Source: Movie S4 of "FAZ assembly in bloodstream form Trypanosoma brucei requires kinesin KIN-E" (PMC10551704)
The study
The authors localise KIN-E, a kinetoplastid-specific kinesin, in bloodstream-form parasites and use tetracycline-inducible RNAi to test what it does. In normal cells the flagellum runs along the cell body and is anchored to it by the flagellum attachment zone; a dividing cell builds a new flagellum beside the old one.

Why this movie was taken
It is one of four live recordings of flagella. Movies S1 and S2 show parental 90-13 cells; S3 and S4 show KIN-E RNAi cells 24 h after induction with tetracycline. The caption calls the cell in S4 a dividing cell. Cells are in a glass-bottom dish on an Olympus IX71 microscope with an sCMOS camera. The image is greyscale, a single panel, with no fluorescent marker described; the contrast method is not stated. The caption gives one frame every 20 ms, played at 25 frames/s (the methods instead say 20 frames/s). No clock or scale bar is visible in the first and last frames.

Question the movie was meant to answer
24 h after KIN-E knockdown is induced, how are the flagella arranged relative to the cell body, and do they move, and how?

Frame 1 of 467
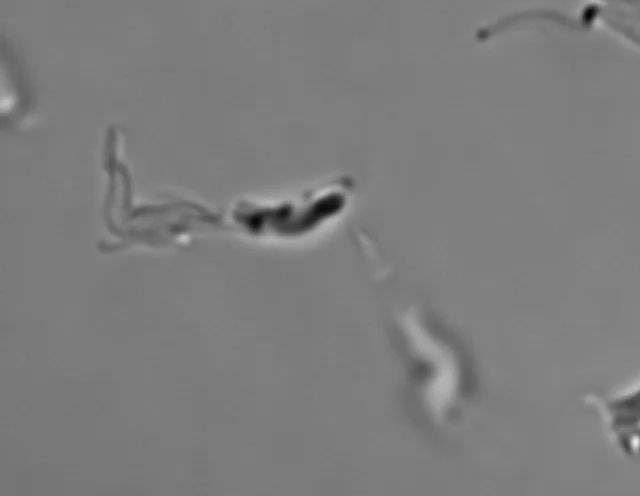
Trypanosoma brucei swims with a single flagellum, whose axoneme bends as dynein arms slide its microtubule doublets. The flagellum leaves a pocket near the posterior end of the cell. The flagellum attachment zone, a line of adhesion complexes and cytoskeletal filaments, then holds it against the body, so each beat also deforms the cell, and normally only a short tip runs free at the anterior. A dividing cell assembles a second flagellum and attachment zone beside the old ones, so attachment has to be built anew each cycle. The movie probes whether flagella stay anchored, and still beat, 24 h after KIN-E RNAi is induced.

The dividing cell probably already consists of two daughters joined end to end. A dense, bent body meets a paler one at a narrow waist, and the paler body shows mainly as two edge lines that turn sharply and run into a thin tip. A second thin strand leaves the paler daughter near that turn and points another way, so it may be a flagellum that is not following the body. A faint strand also lies beyond the dense daughter's far end, but its owner is unclear. Neighbouring cells are out of focus or cut off, so they offer little comparison. A single frame shows bends but cannot show beating.

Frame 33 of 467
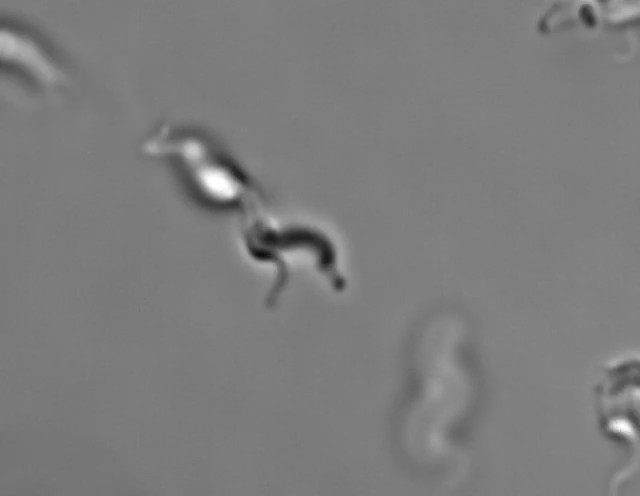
The dividing cell is beating vigorously but goes almost nowhere: its dynein-driven bends swing and twist two bodies about a narrow junction. Over these 32 intervals (about 0.6 s by the caption, 1.6 s by the methods), the pair turns from roughly level to diagonal, and the junction holds. The daughters are probably in late cytokinesis, which in trypanosomes cleaves from anterior to posterior and leaves them joined at or near their posterior ends, often twisting about that link (PMC4159584).

Each daughter shows more than one thin end, most clearly about two-thirds of the way through the interval. The paler daughter tapers into one wavy tip while a second long filament waves from its back, swings over toward the junction and fades out of focus. The denser daughter sends out a long, wavy tip from its far end, and a short, bent projection persists beside the junction, lengthening and hooking as it swings. The axonemes are therefore active, and at least the paler daughter's back filament follows a path its body does not, which suggests weakened attachment. The projection beside the junction could be a daughter's posterior end or another free flagellum; its base is hidden.

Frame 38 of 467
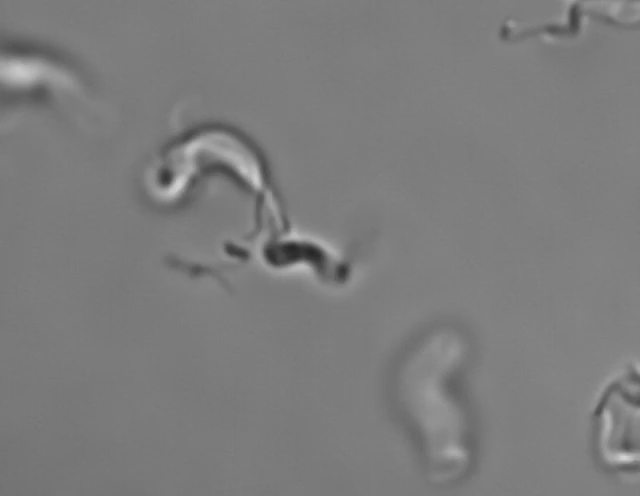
The dividing cell now sweeps out a long, flexible filament from beside the junction, probably a flagellum beating free of the body. Within five intervals (about 0.1 s by the caption, 0.25 s by the methods) the short projection lengthens into a thin, curved strand, then kinks sharply. That length and flexibility favour a detached flagellum over a daughter's posterior end. Much of the lengthening is probably the strand swinging into the focal plane, and the gaps along it are likely out-of-focus stretches rather than breaks.

The other daughter uncurls from a foreshortened shape into an arch while its far end hooks over, so its own axoneme is still deforming its body. As the pair shifts, the junction resolves into at least two slender strands. One may be the last cytoplasmic bridge and another a flagellum crossing it, so the tether I described may not be a single link. The daughters remain joined, bending with little net travel.

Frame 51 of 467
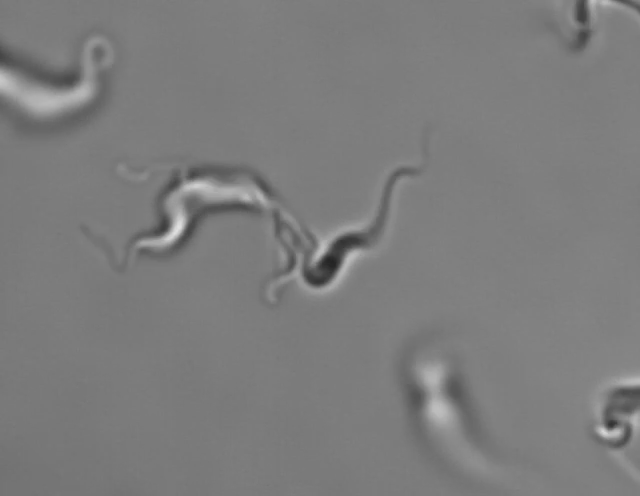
The daughters remain tethered while at least four filament ends beat around them, more than the two flagella expected of a simple dividing pair. Each daughter sends a tapering body into a thin free tip, probably its attached flagellum at the anterior end. Another strand bows away from the paler daughter's back and whips over it, and a fourth, beside the tether, extends, folds and kinks repeatedly. These last two are probably detached flagella. One explanation is that each daughter has begun another flagellum before abscission, with the newer one failing to attach; their bases are not resolved enough to prove this.

Over 13 intervals (about 0.26 s by the caption, 0.65 s by the methods), the paler daughter's hooked anterior unrolls into an S, so its attached flagellum still bends the body. The denser daughter swings its far end around and extends it, showing that its earlier stubbiness was largely foreshortening. Detachment therefore seems to spare motility and to affect only some flagella.

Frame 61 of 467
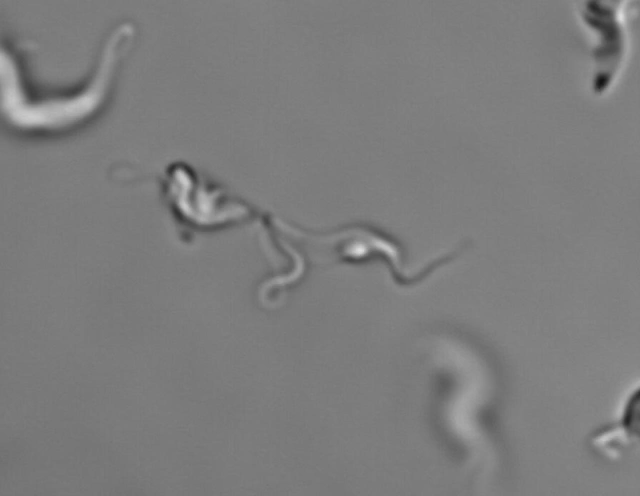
The paired daughters keep beating while joined, and the filament beside their tether proves long enough to fold into a hairpin. Over 10 intervals (about 0.2 s by the caption, 0.5 s by the methods), a kinked strand and a longer, thinner arc appear together there, but at their clearest the kinked strand doubles back on itself and seems to run on into the arc. They are therefore probably one long, free flagellum rather than two. It then uncoils into an S with a hooked tip and meets the paler daughter's tapered end at a dark node on the tether. An exit so near the posterior, where the flagellar pocket lies, fits a flagellum free along most of its length, though strands may merely cross there and either daughter could own it.

The other daughter's anterior tip folds back, straightens, ripples and bends again, so its axoneme is still generating bends. Its body turns from dark to bright, so "denser" described focus or orientation, not its contents. The paler daughter curls its anterior out of plane into a compact, foreshortened form, while a filament that had arced over its back reaches beyond it. The daughters do not separate.

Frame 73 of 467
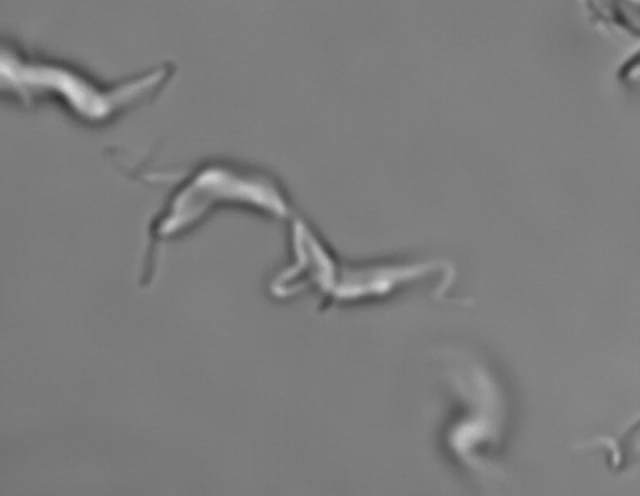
The daughters stay tethered, and the pair now reads most simply as two cells with two flagella each: one bending the body, one beating free. Joined daughters that each carry two flagella also occur in unperturbed bloodstream cultures, about 1.5% of cells in one line, so the number of flagella need not be a knockdown effect (PMC4159584). Over 12 intervals (about 0.24 s by the caption, 0.6 s by the methods), the paler daughter uncurls into a long arch. Its anterior end finishes in a free tip pointing one way, while a separate filament extends another way from behind its back, its outer part blurred and apparently forked.

The other daughter stretches out, then tips and hooks its anterior end, so its attached axoneme is still active. The filament beside the tether swings along this daughter's body and away, then folds sharply back. It now appears to leave from this daughter's side of the constriction, near where its flagellar pocket should lie, and its outer arc drops out of focus partway. Probably the free flagella are the newer ones, built without lasting attachment: when another attachment protein, FLA3, is depleted in bloodstream cells, the new flagellum detaches first while the old one stays attached (PMC3546053). Their beating shows that the axoneme can generate bends without being anchored.

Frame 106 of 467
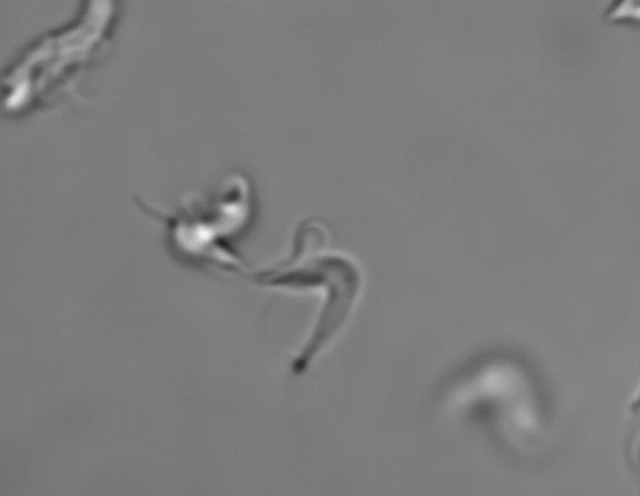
The tethered daughters keep bending and twisting, and their free flagella go through bends tighter than an attached flagellum could easily make. Over 33 intervals (about 0.66 s by the caption, 1.65 s by the methods), the paler daughter coils, tips end-on and folds, while its extra filament curls into a loop, hooks the other way and straightens. That filament repeatedly emerges at the bend in the body, well away from the tether, so it may be held along its first stretch or merely pass behind the cell.

The other daughter's filament trails on one side, unfurls as a long wave, then curls back on the opposite side, still rising near the tether. Probably body rotation contributes to the switch. Its single continuous arc supports one long flagellum here. The daughter's body meanwhile curls and extends into an arch.

The tether looks thin but holds. A neighbouring cell also shows a faint strand on its flank besides its anterior tip, suggesting detachment is not unique to this pair.

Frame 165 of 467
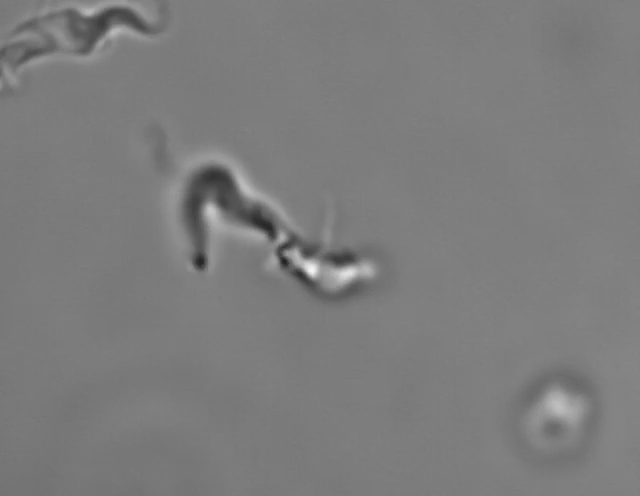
The joined daughters keep beating without separating or travelling far, and the clearest new evidence is for how their free flagella are arranged. Over 59 intervals (about 1.2 s by the caption, 3 s by the methods), the filament beside the tether zigzags away from its daughter, lies along the body, then arches off it with open space beneath, while that daughter's anterior separately coils into a hook. A flagellum probably bends independently of the body here because lateral attachment is missing along most of its length.

The daughter I called paler, now dark through focus or orientation, twice shows two strands beyond its anterior, one looped at first. That strengthens the two-flagella reading, although their bases remain hidden. Its body still rolls and hooks, so attached axonemes probably still drive it.

The tether goes from drawn out to short and kinked, probably through twisting or tilt as the daughters swing; this is not evidence of progress toward abscission. The neighbouring cell again projects thin side strands, weakly supporting detachment there too.

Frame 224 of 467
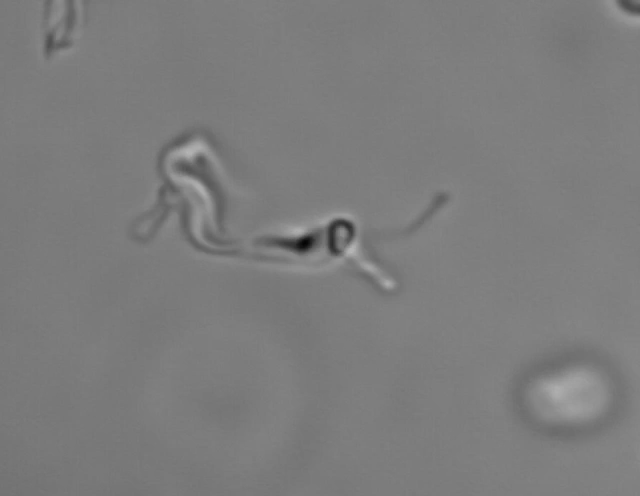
The daughters appear further apart by the end but stay linked, and each again shows two separately moving ends, consistent with one attached and one free flagellum per daughter. Over 59 intervals (about 1.2 s by the caption, 3 s by the methods), the left-hand daughter, first called paler, coils, opens into a C and refolds. Its tapering anterior points one way while a second filament leaves the convex side of its body at a dark node, then doubles into a narrow loop. That exit point persists as the body rolls, so the filament is probably held there and free beyond it, although a crossing remains possible.

Beside the tether, the right-hand daughter's filament kinks sharply; later two strands diverge beyond its body, one straight and one wavy.

The connection briefly drops out of focus, then reappears as a long, thin strand that passes this daughter's tapered, probably posterior, end and runs along its flank. The daughters have therefore not separated. This fits the known pre-abscission arrangement, in which the pointed posterior of the old-flagellum daughter is bridged to the side of the new-flagellum daughter (PMC4159584), but part of the strand could be a flagellum lying alongside. Opposed beating or tilt could account for the apparent stretching.

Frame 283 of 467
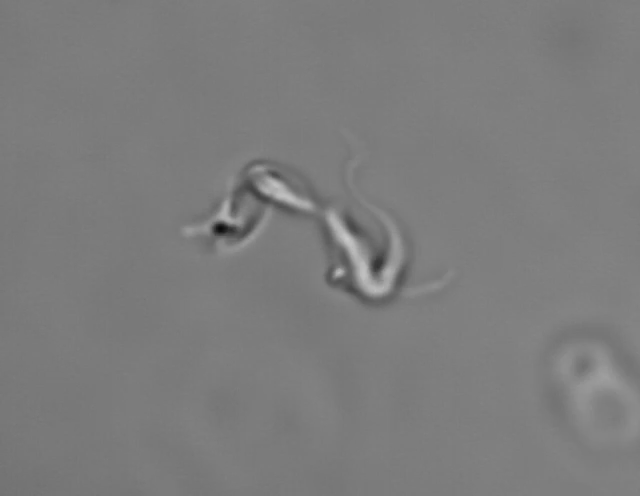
The daughters stay tethered and keep beating, and their free flagella now show different exit points. Over 59 intervals (about 1.2 s by the caption, 3 s by the methods), the right-hand daughter's flagellum hooks away from its body beside the tether, then hangs clear as a wave while the body extends in another direction. This is the best view yet of an exit near the posterior, where the flagellar pocket should lie, so little of this flagellum seems anchored.

The other daughter's filament instead ripples from the shoulder of its body, while its tapering anterior bends separately. That flagellum is probably attached up to the shoulder, though a displaced exit or a crossing remains possible.

The right-hand daughter finally folds into a V with a long, wavy anterior tip. A spot on one flank and a strand beyond the bend may be one flagellum passing behind it.

The tether is soon short and pinched again, so its earlier length was probably tilt, reversible stretch or an overlapping flagellum, not progress toward abscission.

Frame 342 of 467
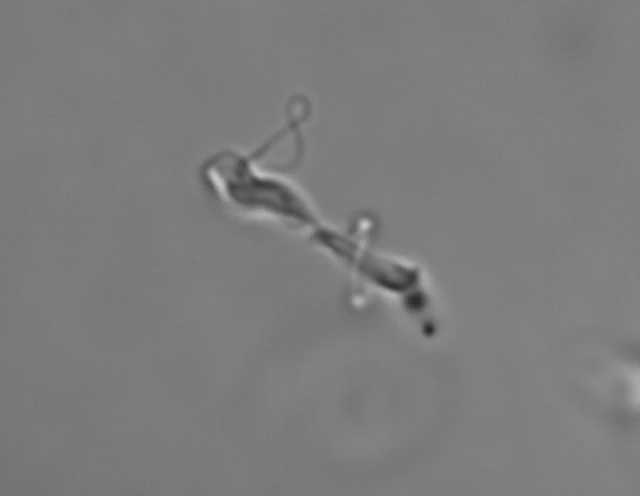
The right-hand daughter's free flagellum springs clear of its body, and both free flagella bend in ways that a flagellum anchored along its flank could hardly follow. Over 59 intervals (about 1.2 s by the caption, 3 s by the methods), the left-hand daughter's two strands first splay apart beyond its anterior. Its body then folds up, and a uniformly thin filament rises from the shoulder and crosses itself in a small loop. That thinness favours a flagellum without cell body alongside it.

The right-hand daughter first folds so tightly that a thin end reaches back beside its partner, then whips its anterior into a hook and straightens. Its free flagellum crosses the body, then lifts off beside the tether and stretches out past the far end of the body, with open space between them, before folding back against it. By the end it crosses the body midway again with a bright spot at each end, probably where it turns along the line of sight; it may be partly wrapped around the body, or simply passing over or under it.

The tether fades to a thin strand, then looks pinched again, and the daughters remain joined. Both still beat without travelling far, so the visible deficit is one of attachment rather than of bend generation.

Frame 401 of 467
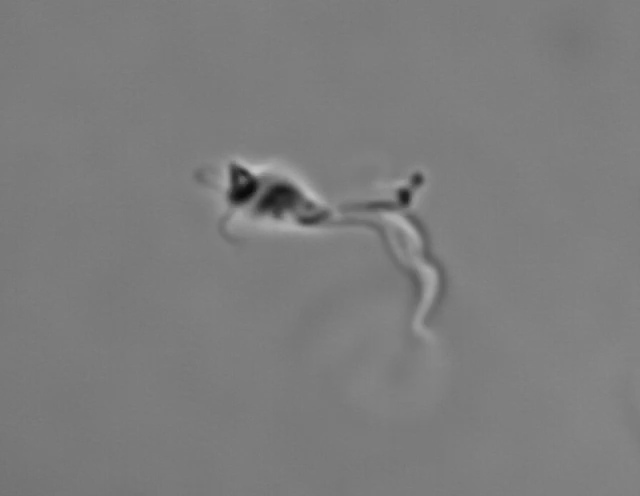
The right-hand daughter's flagellum and body now bend along separate paths from close to the tether, again suggesting that little of this flagellum is anchored. Over 59 intervals (about 1.2 s by the caption, 3 s by the methods), the filament curls beneath the body, arches over it, then extends out of focus beyond it. Meanwhile the body straightens, hooks and sends a wave into its anterior tip. By the end, a thin, straight strand ending in dark spots diverges from the broader, bent body. The spots probably mark turns along the line of sight, though part of that strand could be the body's posterior edge.

The left-hand daughter's loop opens, and two strands splay beyond its folded anterior. Its body then curls and tilts into a compact form, so its later thickness is probably foreshortening rather than swelling. Thin, curved strands still emerge from it.

For much of the first half of this interval the link runs as a thin strand past the right-hand daughter's blunt, apparently free posterior end and along its flank. That again suggests a bridge to the side of this daughter rather than tip to tip, although the strand may include its flagellum. Later the link looks narrow and pinched, and the daughters have not visibly separated.

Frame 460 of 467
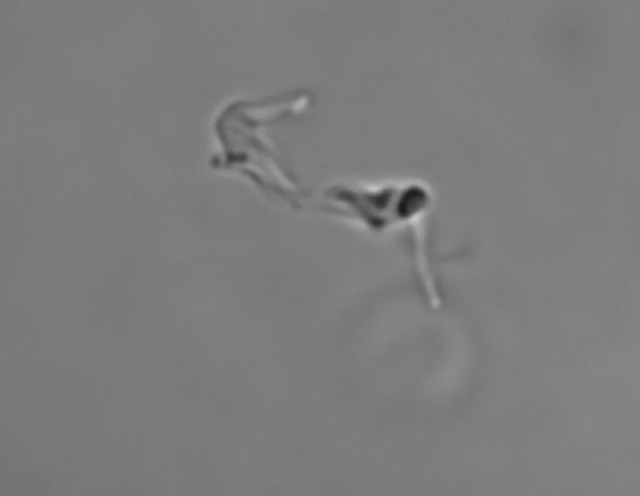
The right-hand daughter gives its clearest evidence yet of a flagellum free almost from its exit, while a separate wave bends the body. Over 59 intervals (about 1.2 s by the caption, 3 s by the methods), this flagellum leaves beside the tether, kinks, arches and curls at its tip. It then coils tightly at its base while the body extends the opposite way into a wavy anterior tip. An attachment zone along the flank would largely prevent such independent paths.

The left-hand daughter also bends its anterior separately from a filament that hangs below the body, then extends sideways. Once, two thin strands appear besides its curved anterior; these may be parts of one looped flagellum or a further one, so two flagella per daughter remains an inference.

The daughters end in folded or foreshortened shapes, with only a faint link between them and no clear abscission. Beating thus persists despite apparently defective attachment; without a control here, the movie alone cannot assign that defect to KIN-E loss.

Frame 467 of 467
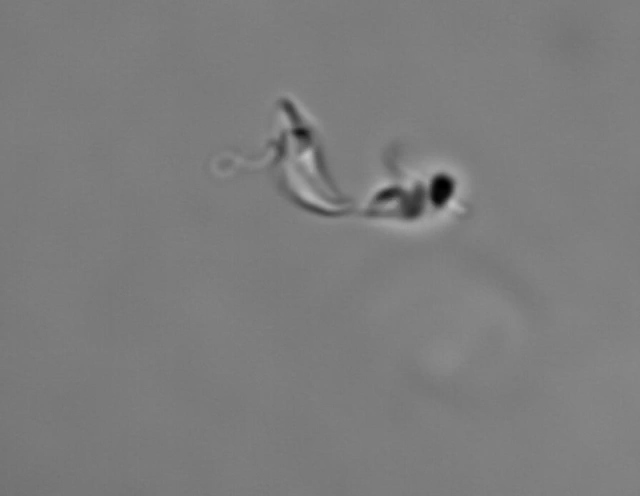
The daughters are still joined as the movie ends, and each still beats a flagellum along a path its own body does not follow. Over seven intervals (about 0.14 s by the caption, 0.35 s by the methods), the left-hand daughter's filament swings out from a dark node at the shoulder into a thin wave with a looped tip, while its anterior hooks and then straightens another way. The node was therefore probably this flagellum seen nearly end-on at or near where it leaves the body, which supports attachment up to the shoulder and freedom beyond.

The right-hand daughter unfolds and refolds while a filament curls into a loop over its back, then opens. A faint arc briefly appears on the opposite side, either the same flagellum passing behind the body or a further one, so the flagellum count remains unsettled.

The tapered ends now meet at a narrow junction, so the link's earlier faintness was probably focus. Anchoring appears impaired while axonemes keep bending, with little net travel.

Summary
Dynein-driven axoneme bends propel *T. brucei*, and the flagellum attachment zone normally passes them to the cell body. Here two daughters, probably in late cytokinesis, stay joined near their tapered, probably posterior, ends throughout (about 9.3 s by the caption, 23 s by the methods). Four thin ends surround the pair as early as frame 20 (0.4 or 1.0 s). Both bodies keep bending into anterior tips, so each probably retains an attached flagellum, while other filaments bend along separate paths. The right-hand daughter's filament repeatedly leaves beside the tether, folds into a hairpin (frames 57–58), and lifts clear beyond its body at frame 327 (6.5 or 16 s). The left-hand daughter's rises from its shoulder, looping by frame 342 (6.8 or 17 s) and again at the end. The tether's apparent length and thickness vary reversibly, without clear abscission. The daughters twist and pull against each other, and the pair shifts by less than half its own span.

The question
The movie answers partly. Some flagella appear detached along much of their length, yet they move actively: they wave, kink, coil and loop independently of the body. Frames 224–283, 324–328 and 401–467 show this best. Other flagella probably remain attached, because both bodies still bend into active anterior tips (frames 51–73). In the companion parental pair (Movie S2), each daughter shows one tapering tip and no side filament, although that pair also stays joined and travels little. Detachment therefore fits KIN-E knockdown, but poor travel and the persistent tether do not by themselves. Depleting another attachment protein, FLA3, likewise leaves bloodstream cells with detached, beating new flagella and attached old ones (PMC3546053). Which flagella are old or new here, and where each exits, remain uncertain because strands cross and leave focus. One pair per condition cannot prove the cause or show whether beating is normal.

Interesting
First, each daughter may carry two flagella before abscission (frames 20, 51, 73, 224). Bloodstream cells often start another cycle while still joined; such four-flagellate doublets made up 1.5% of one unperturbed culture (PMC4159584). The likely abnormality is thus not the count but that one flagellum per daughter is unattached. Confidence is moderate, since one looped flagellum can mimic two. Label axonemes, basal bodies and DNA, and count them in joined pairs over an induction time course.

Second, detachment may differ between daughters: one flagellum seems free almost from its exit, the other only beyond the shoulder (frames 283, 401–467). Attachment-zone assembly might stop at different points, or one exit may be displaced. Confidence is moderate to low. Label attachment-zone and pocket-collar proteins and measure the attached length.

Third, the tether survives vigorous opposed beating and sometimes seems to join the flank of the right-hand daughter, past its posterior tip (frames 221–224, 345–370). A bridge to the side of the new-flagellum daughter is normal before abscission and can last over 20 minutes (PMC4159584), so this recording is far too short to suggest delay. Confidence is high that they stay joined, low on which daughter is which. Label the old flagellum and time abscission in induced and uninduced cells.

